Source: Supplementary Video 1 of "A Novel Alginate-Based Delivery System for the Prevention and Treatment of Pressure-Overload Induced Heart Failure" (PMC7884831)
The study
The authors enclose the neuropeptide α-CGRP in alginate microcapsules about 200 µm wide, and test the capsules on cultured cells and in mice with a surgically narrowed aorta.

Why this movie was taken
It belongs to a cell viability test on the mouse cardiac muscle line HL-1. Confluent cells in a coated 24-well plate were loaded with Fluo-4AM, a calcium indicator dye (green, brighter when calcium rises), and filmed on an EVOS FL Auto 2 microscope with a 10x objective. Two videos exist: time 0 (before capsules) and 60 min after adding capsules (10 µM α-CGRP). From file order this is probably the time 0 video, but no label confirms it. Single panel; no clock or scale bar is visible, and the frame interval is not given. The paper does not explain the small red spots.

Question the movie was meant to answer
Do the HL-1 cells show contraction and calcium changes, where and with what timing, for comparison between the two time points?

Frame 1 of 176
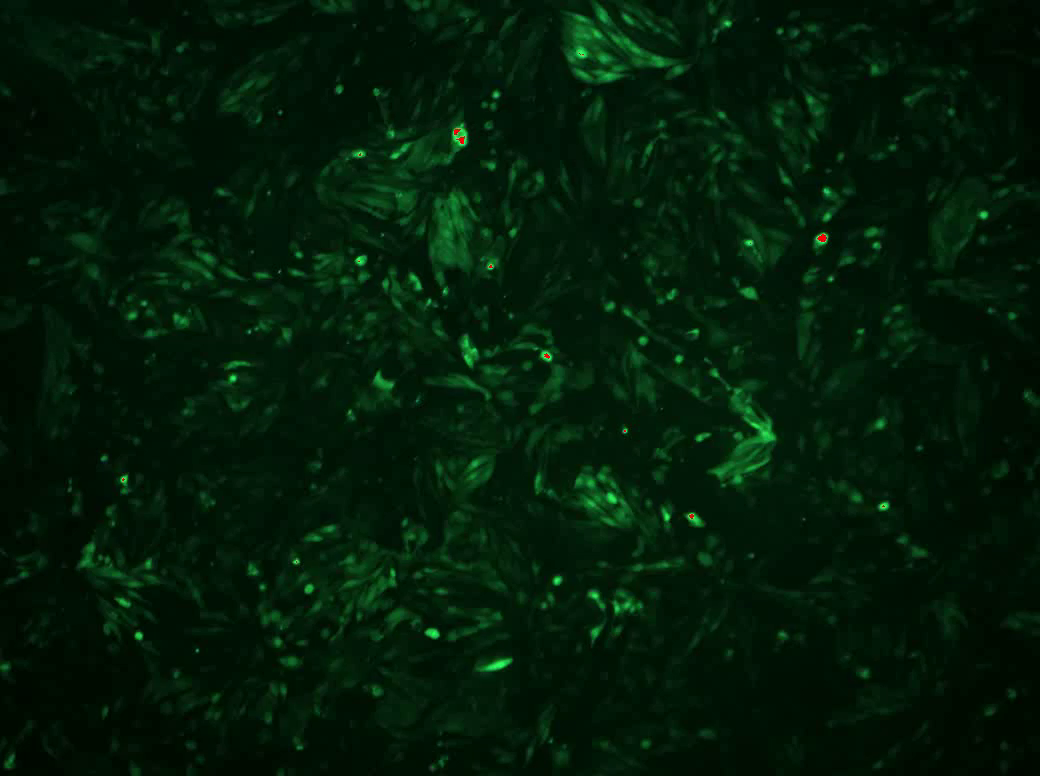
HL-1 cells are a mouse atrial muscle line that can beat on its own. In cardiac muscle generally, an action potential opens L-type calcium channels, the entering calcium releases more from the sarcoplasmic reticulum through ryanodine receptors, and the rise drives the myofilaments to shorten. SERCA and the sodium-calcium exchanger then clear the calcium and the cell relaxes, while gap junctions pass excitation to neighbours so that a coupled sheet fires nearly together. Fluo-4 should report each cycle as a brief brightening. The movie probes whether these cells cycle calcium and contract, probably as the baseline before the α-CGRP capsules are added.

Here the cells hold dye, so many have the esterase activity and intact membranes needed to trap it. Elongated cells lie side by side in fans and bundles, an arrangement that would let them pull together, separated by dim regions where cells probably hold less dye or less calcium. Scattered compact, rounded cells are much brighter; they may be calcium-overloaded, dying, or simply thicker. The marked spots sit in the cores of the brightest ones and are probably saturated pixels, not a second label. Fluo-4 brightness also depends on loading and thickness, so one frame cannot tell resting cells from cells in mid-transient.

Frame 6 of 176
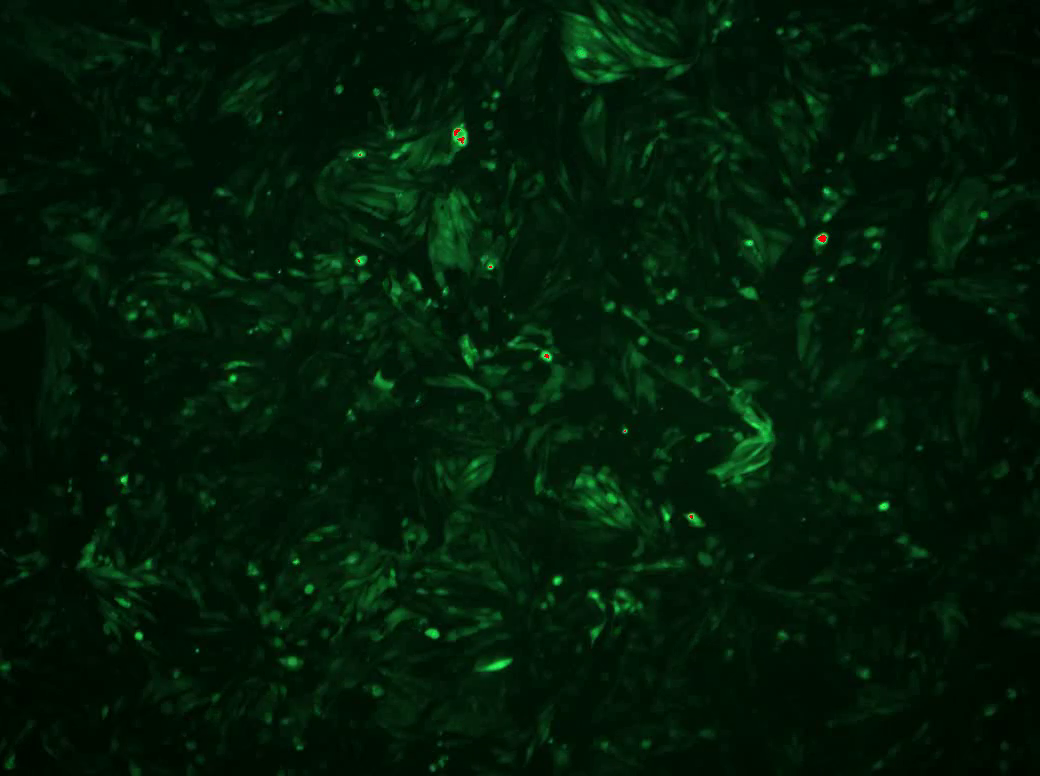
The HL-1 sheet is already cycling calcium, out of step from cell to cell, rather than resting between beats. Over these five frames several cells clear calcium: a compact cell in the lower central fan and another in the lower bundles dim steadily, and the cell at the bend of the angled bundle loses about a third of its Fluo-4 signal. Meanwhile a few cells brighten, including one in the curved central row and two in the left-central group. Bleaching or compression would not make neighbours move in opposite directions, so much of this is probably release and clearance of calcium. No bundle visibly shortens or tugs on its neighbours.

Several compact bright cells lose their marked cores or show smaller ones while the cell bodies stay bright. That fits marks that appear only where signal passes a saturation limit, and argues further against a second label. The sheet as a whole dims by only about 2%.

Without a known frame interval, the speed of these changes cannot be compared with that of a heartbeat.

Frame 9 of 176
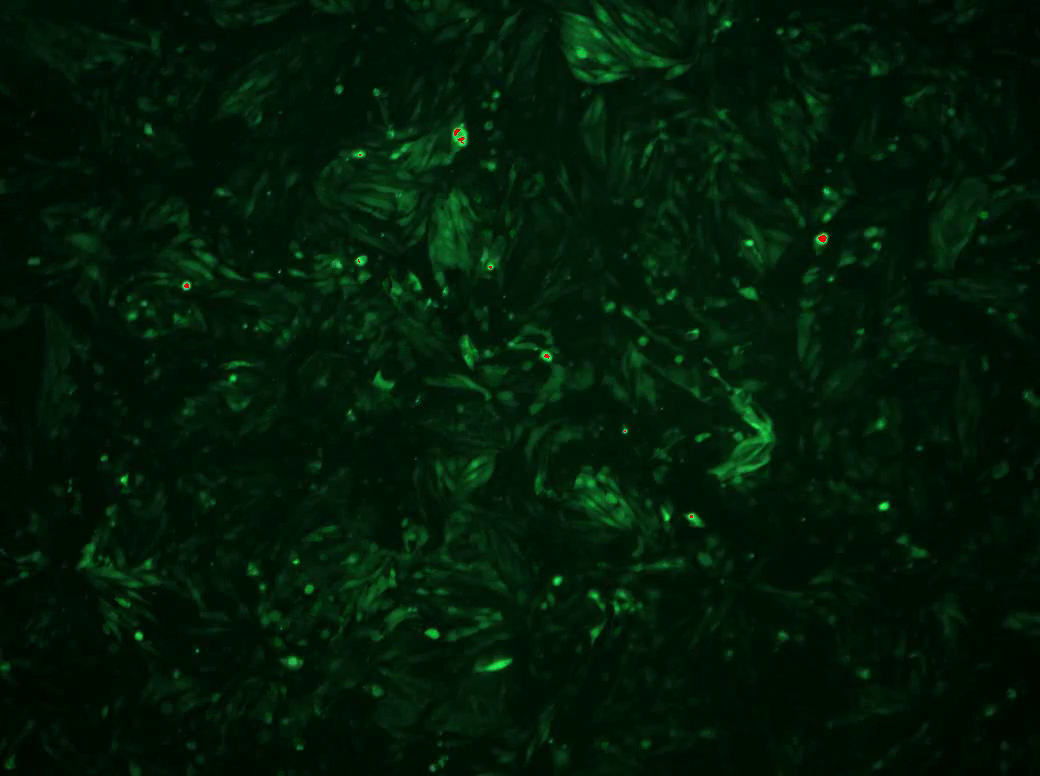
One small, compact HL-1 cell has an abrupt calcium rise. Lying among the elongated cells of a loosely aligned bundle, it is steady through frame 7, then its Fluo-4 signal more than doubles within about two frames and passes the apparent saturation limit at frame 9. Dye loading or thickness would hardly change that fast. A spontaneous release from the sarcoplasmic reticulum or a sudden calcium entry could. Its neighbours do not brighten with it, so this is not a beat conducted through gap junctions; the cell may be poorly coupled, or its rise may have failed to trigger an action potential next door. Whether its signal now falls will help separate a transient from lasting overload in an injured cell.

Elongated cells are active too. In the angled bundle, one spindle-shaped cell brightens by roughly half between frames 6 and 9, and another starts to rise, without visible shortening. The long-standing bright cells keep their marked cores, which fits steadily high signal.

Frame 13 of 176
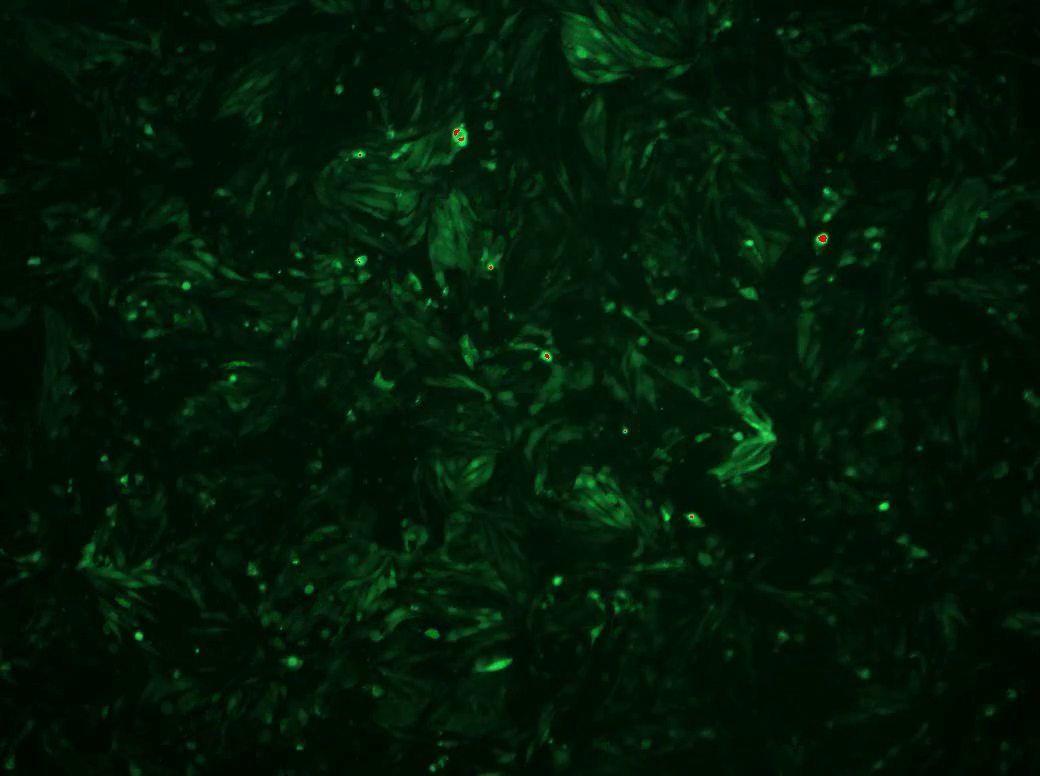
The small compact HL-1 cell clears most of its calcium load, which confirms a transient and makes lasting overload unlikely. Its Fluo-4 signal peaks near frame 11 at about three times its resting level, drops below the saturation limit at frame 12 and has lost roughly half of its rise by frame 13. It stays in place, so it has not drifted away or burst. Uptake by SERCA and export by the sodium-calcium exchanger would explain the fall.

In the angled bundle, calcium rises in elongated cells one after another rather than all at once: as the two that brightened near frames 9 and 10 fade, the cell at the bend jumps by more than half by frame 12. No limb of the bundle visibly shortens, so these could be local transients that spread poorly, or beats too weak to see.

Elsewhere, several cells in the lower central bundles lose signal, including one compact cell, while others hold theirs. That unevenness suggests calcium decline from a raised starting level, though bleaching may add a little.

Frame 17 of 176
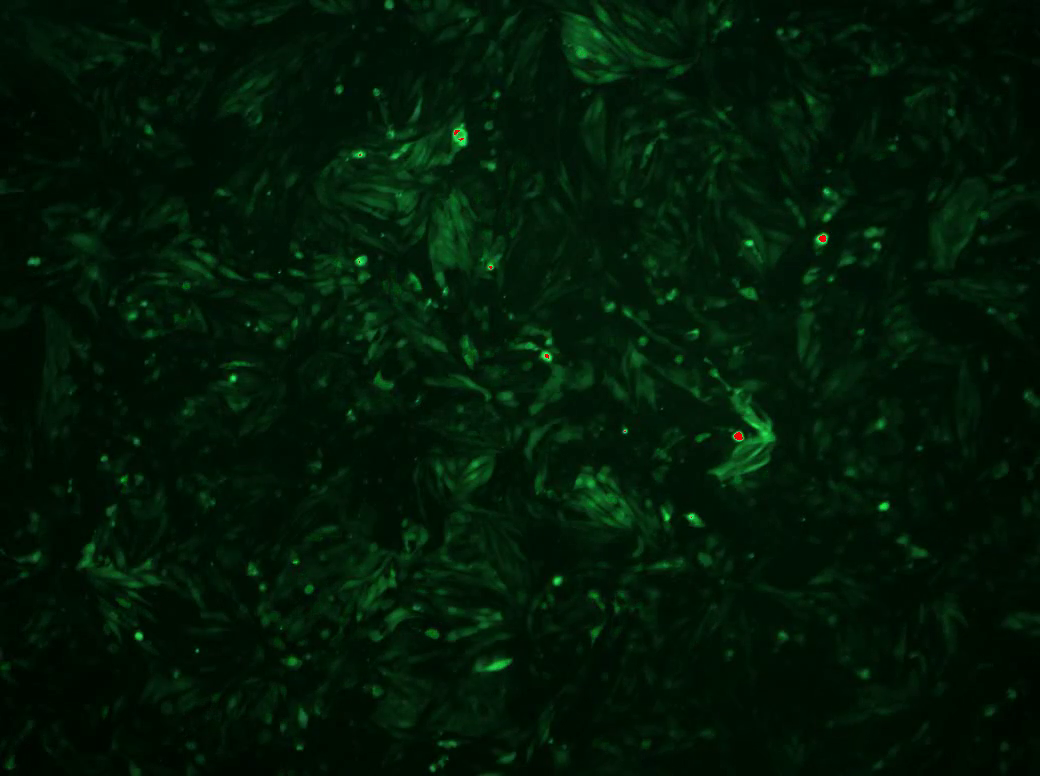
One compact HL-1 cell, in the crook of the bright angled bundle, undergoes a large calcium rise. It had been brightening slowly over about five frames; then its Fluo-4 signal jumps, passes the apparent saturation limit across most of its body at frame 14 and stays there for the rest of this interval. A slow build followed by a jump fits a threshold being reached, such as a filling sarcoplasmic reticulum or a drifting membrane potential. Calcium entry through a damaged membrane could also cause it. Saturation hides any partial decline, so a slow transient and lasting overload still look alike.

The elongated cells beside it do not brighten with it or shorten; the cell at the bend had already risen about two frames earlier on its own course. The rise therefore does not spread visibly through gap junctions.

Meanwhile, another compact cell beside the nearby central fan stays bright but its marked core shrinks and flickers at the limit, suggesting a modest decline. These changes are not synchronised, pointing to separate single-cell activity rather than a sheet-wide beat.

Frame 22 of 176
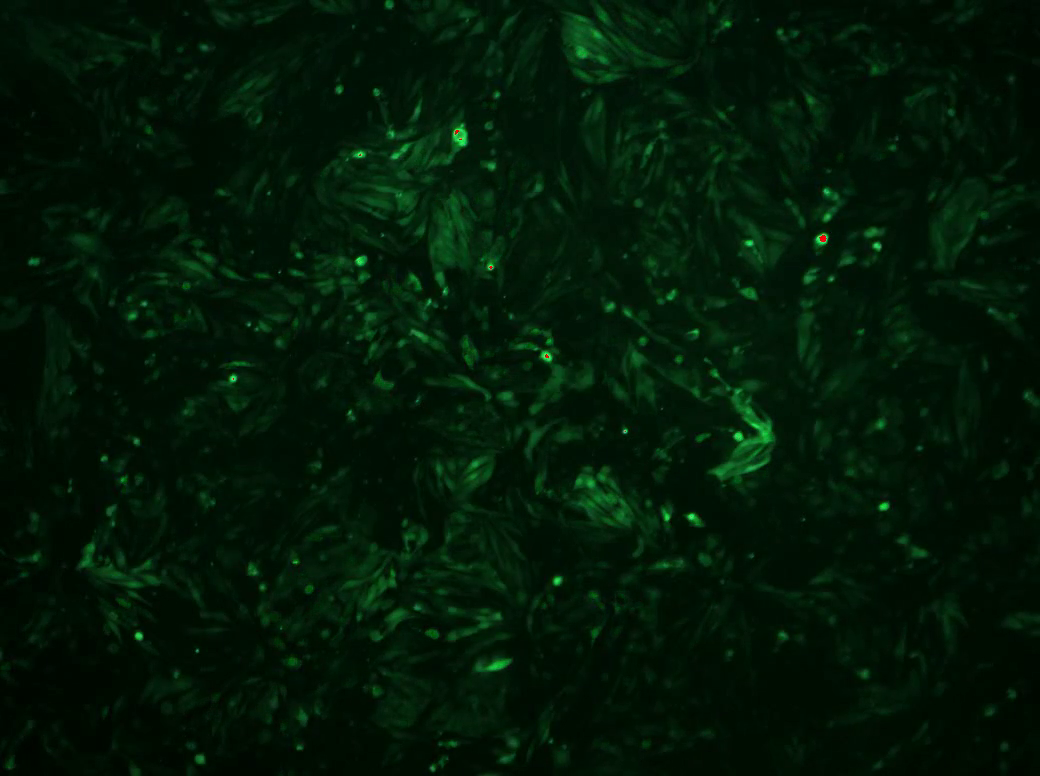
The compact HL-1 cell in the crook of the angled bundle now begins to bring its calcium down. Its saturated core shrinks stepwise over about four frames and is gone by frame 22, while the body stays bright. A fast rise and slower fall would fit release or entry of calcium followed by clearance, probably by SERCA and the sodium-calcium exchanger, and makes lasting overload less likely. Rupture is also unlikely, since the cell keeps its dye, and bleaching would not single it out.

In the curved central row, several cells fire close together. As a cell at the end of the slender one fades from its own brief rise, a small neighbour of the persistently bright cell and a cell at the top of the arc both rise at frame 18 and fall by about 22. Their near coincidence could be a local link through gap junctions or released ATP, though one round could be chance.

The row is not in step with the bundle, and no bundle shortens, so there is still no sheet-wide beat.

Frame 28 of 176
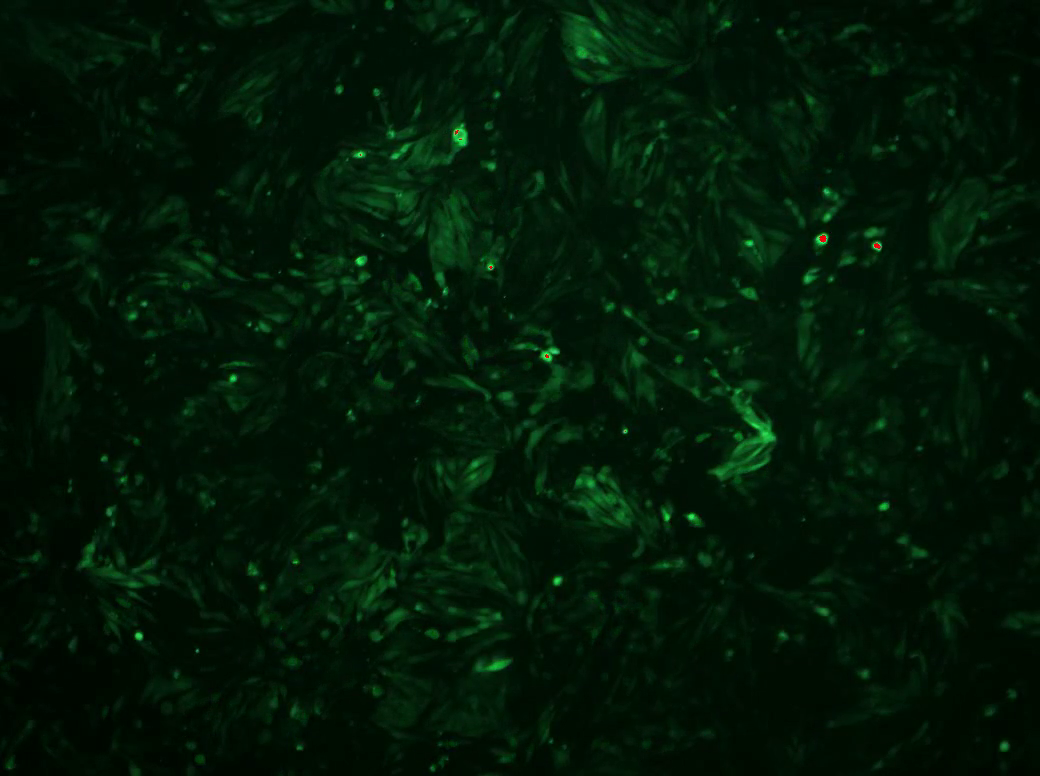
The HL-1 sheet cycles calcium in both rounded and elongated cells. The compact cell in the crook of the angled bundle finishes its recovery, fading to its starting level by about frame 27. This completes a jump-and-slower-fall cycle and confirms that it could clear its calcium, so lasting overload is now unlikely.

Beside it, an elongated cell of the bundle brightens near frame 25 and the cell at the bend near frame 26, each for the second time in this movie. Repetition in spindle-shaped cells means that rhythmic calcium release is not just a property of rounded, possibly injured cells. They do not visibly shorten.

A compact cell near the persistently saturated one, beyond the bundle, has been brightening for several frames, crosses the limit at frame 24 and stays there; its fall has not yet been seen. In the curved row, a different small cell now rises at frame 26, touching the central bright cell and the small one that flashed earlier. It follows that flash by about eight frames, which suits either a slow relay or independent release.

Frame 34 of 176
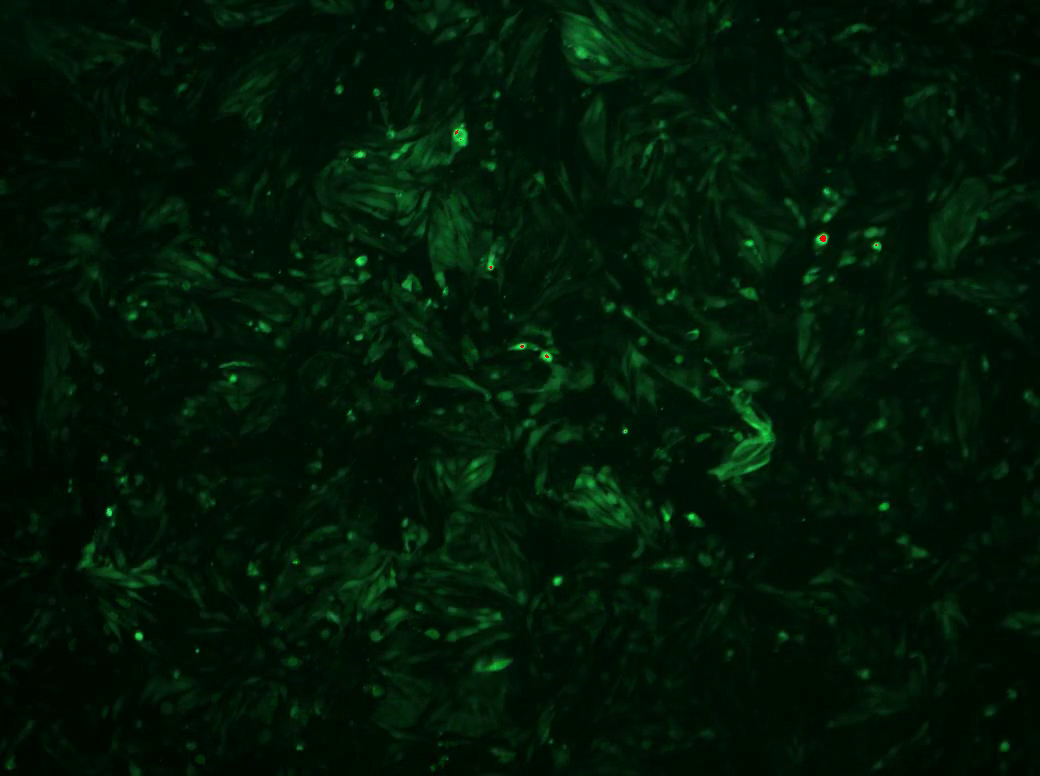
The HL-1 sheet continues to produce separate calcium events, and one that was unfinished now resolves. The compact cell near the persistently saturated one, beyond the angled bundle, sheds its core stepwise from frame 30 until only a trace is left at 34. Having come down while its companion stays saturated, it was probably clearing a transient rather than stuck in overload.

At about frame 31 the slender cell in the curved row crosses the limit within a frame or two and stays high, just after the small cell on the far side of the central bright one has faded. This could be a signal passed locally through gap junctions or released ATP, but the central cell is already saturated, so any relay through it is hidden and chance remains plausible.

Elongated cells take part as well. One in the lower limb of the angled bundle peaks near frame 30, for the second time, and by frames 33 to 34 three or four cells in the left-central bundles brighten, each on its own. No bundle visibly shortens, and the sheet does not fire together.

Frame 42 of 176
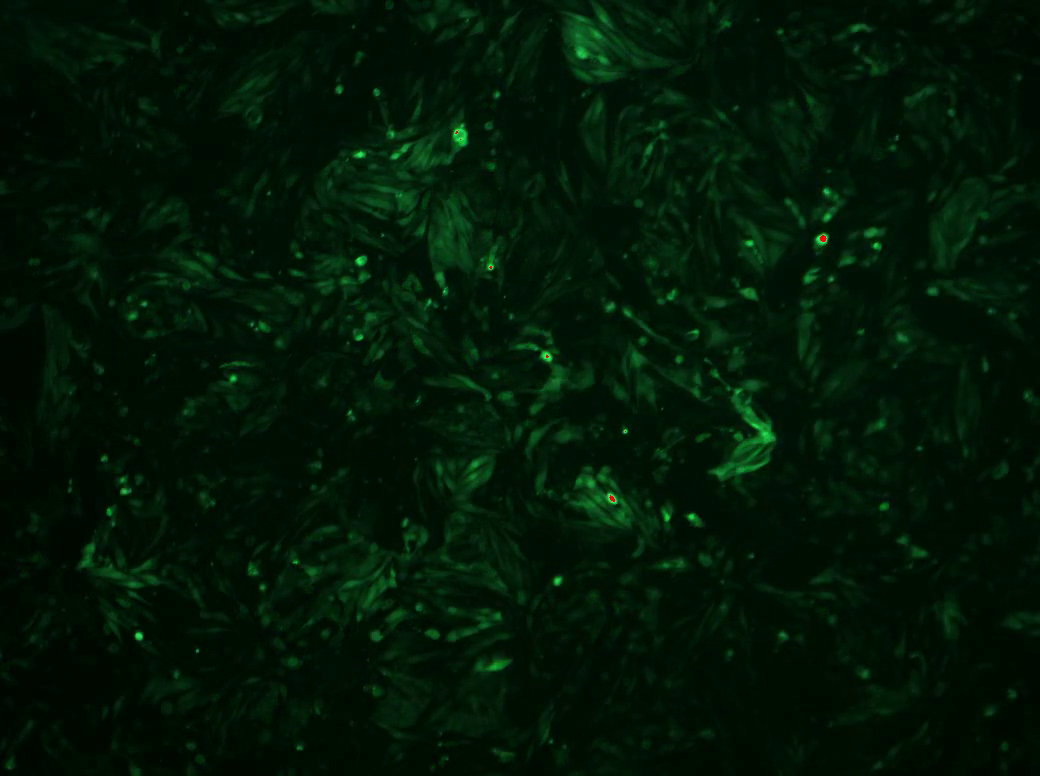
The HL-1 sheet passes through another round of unsynchronised calcium events, and the slender cell in the curved row now recovers. Its core is gone by frame 36 and its body fades to a dim outline by 38. Having risen in one or two frames and declined over several, it probably cleared a transient through SERCA and the sodium-calcium exchanger. The central bright cell stays saturated, so a relay between them remains untestable.

A compact cell within the lower central fan brightens from about frame 33, crosses the limit at 38 and stays there through 42. The elongated cells packed around it neither brighten with it nor shorten. That suggests weak coupling, or a calcium release that does not trigger an action potential.

In the angled bundle, the bend cell rises again by about frame 38 and an elongated neighbour peaks near 41, each for the third time, at intervals of roughly 12 to 16 frames. These spindle-shaped cells look like regular oscillators, faster than the compact cells, yet still without visible contraction.

The companion of the persistently saturated cell loses its last small core.

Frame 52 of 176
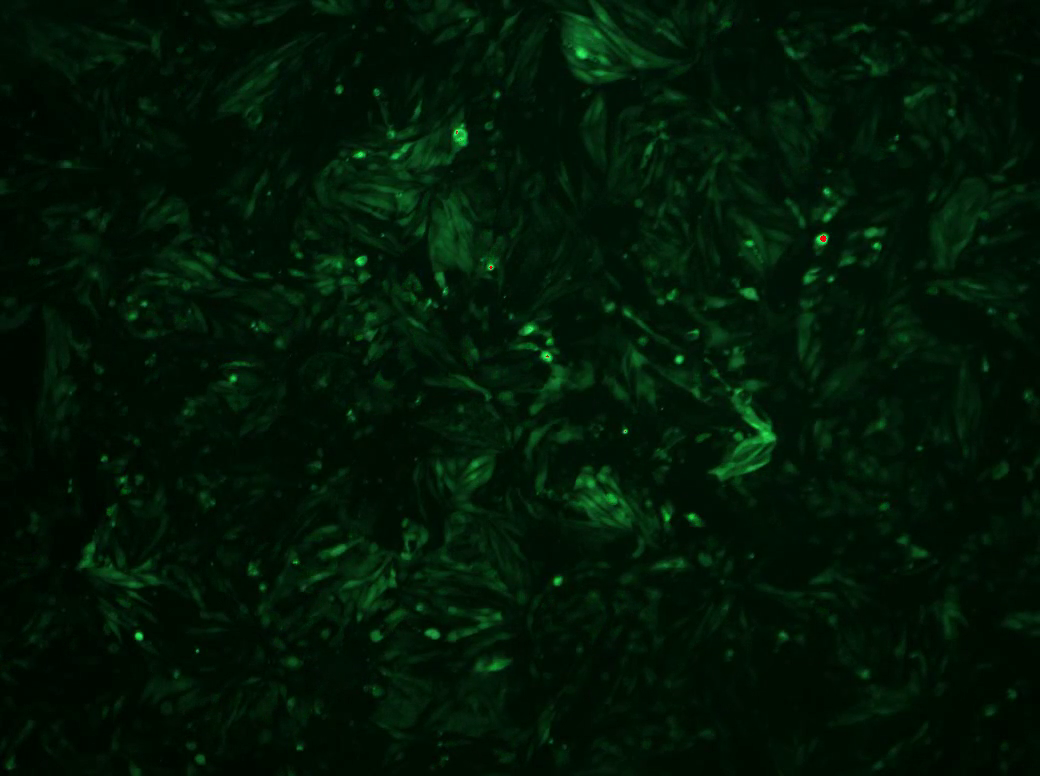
The curved central row of HL-1 cells fires again as a group while the compact cell in the lower central fan recovers. The fan cell loses its saturated core by frame 45, then its Fluo-4 signal fades over several frames, again a fast rise followed by slower clearance.

In the row, the cell at the top of the arc rises at frame 45. Three more rise within a frame of each other at 48 to 49: the cell at the end of the slender one, the small neighbour, and the larger cell at the upper end, which stays bright as the small ones fade by 52. The small neighbour last fired about 30 frames earlier, again within a frame or two of its partner near the slender cell. That repeated pairing makes a local link more plausible, perhaps through gap junctions or released ATP, though similar rhythms could also coincide.

The elongated bundle cells keep pulsing out of step with one another, near frames 46 and 51. A compact cell toward the angled bundle brightens by 52, and the upper fan regains signal, including its brightest cell. No bundle visibly shortens.

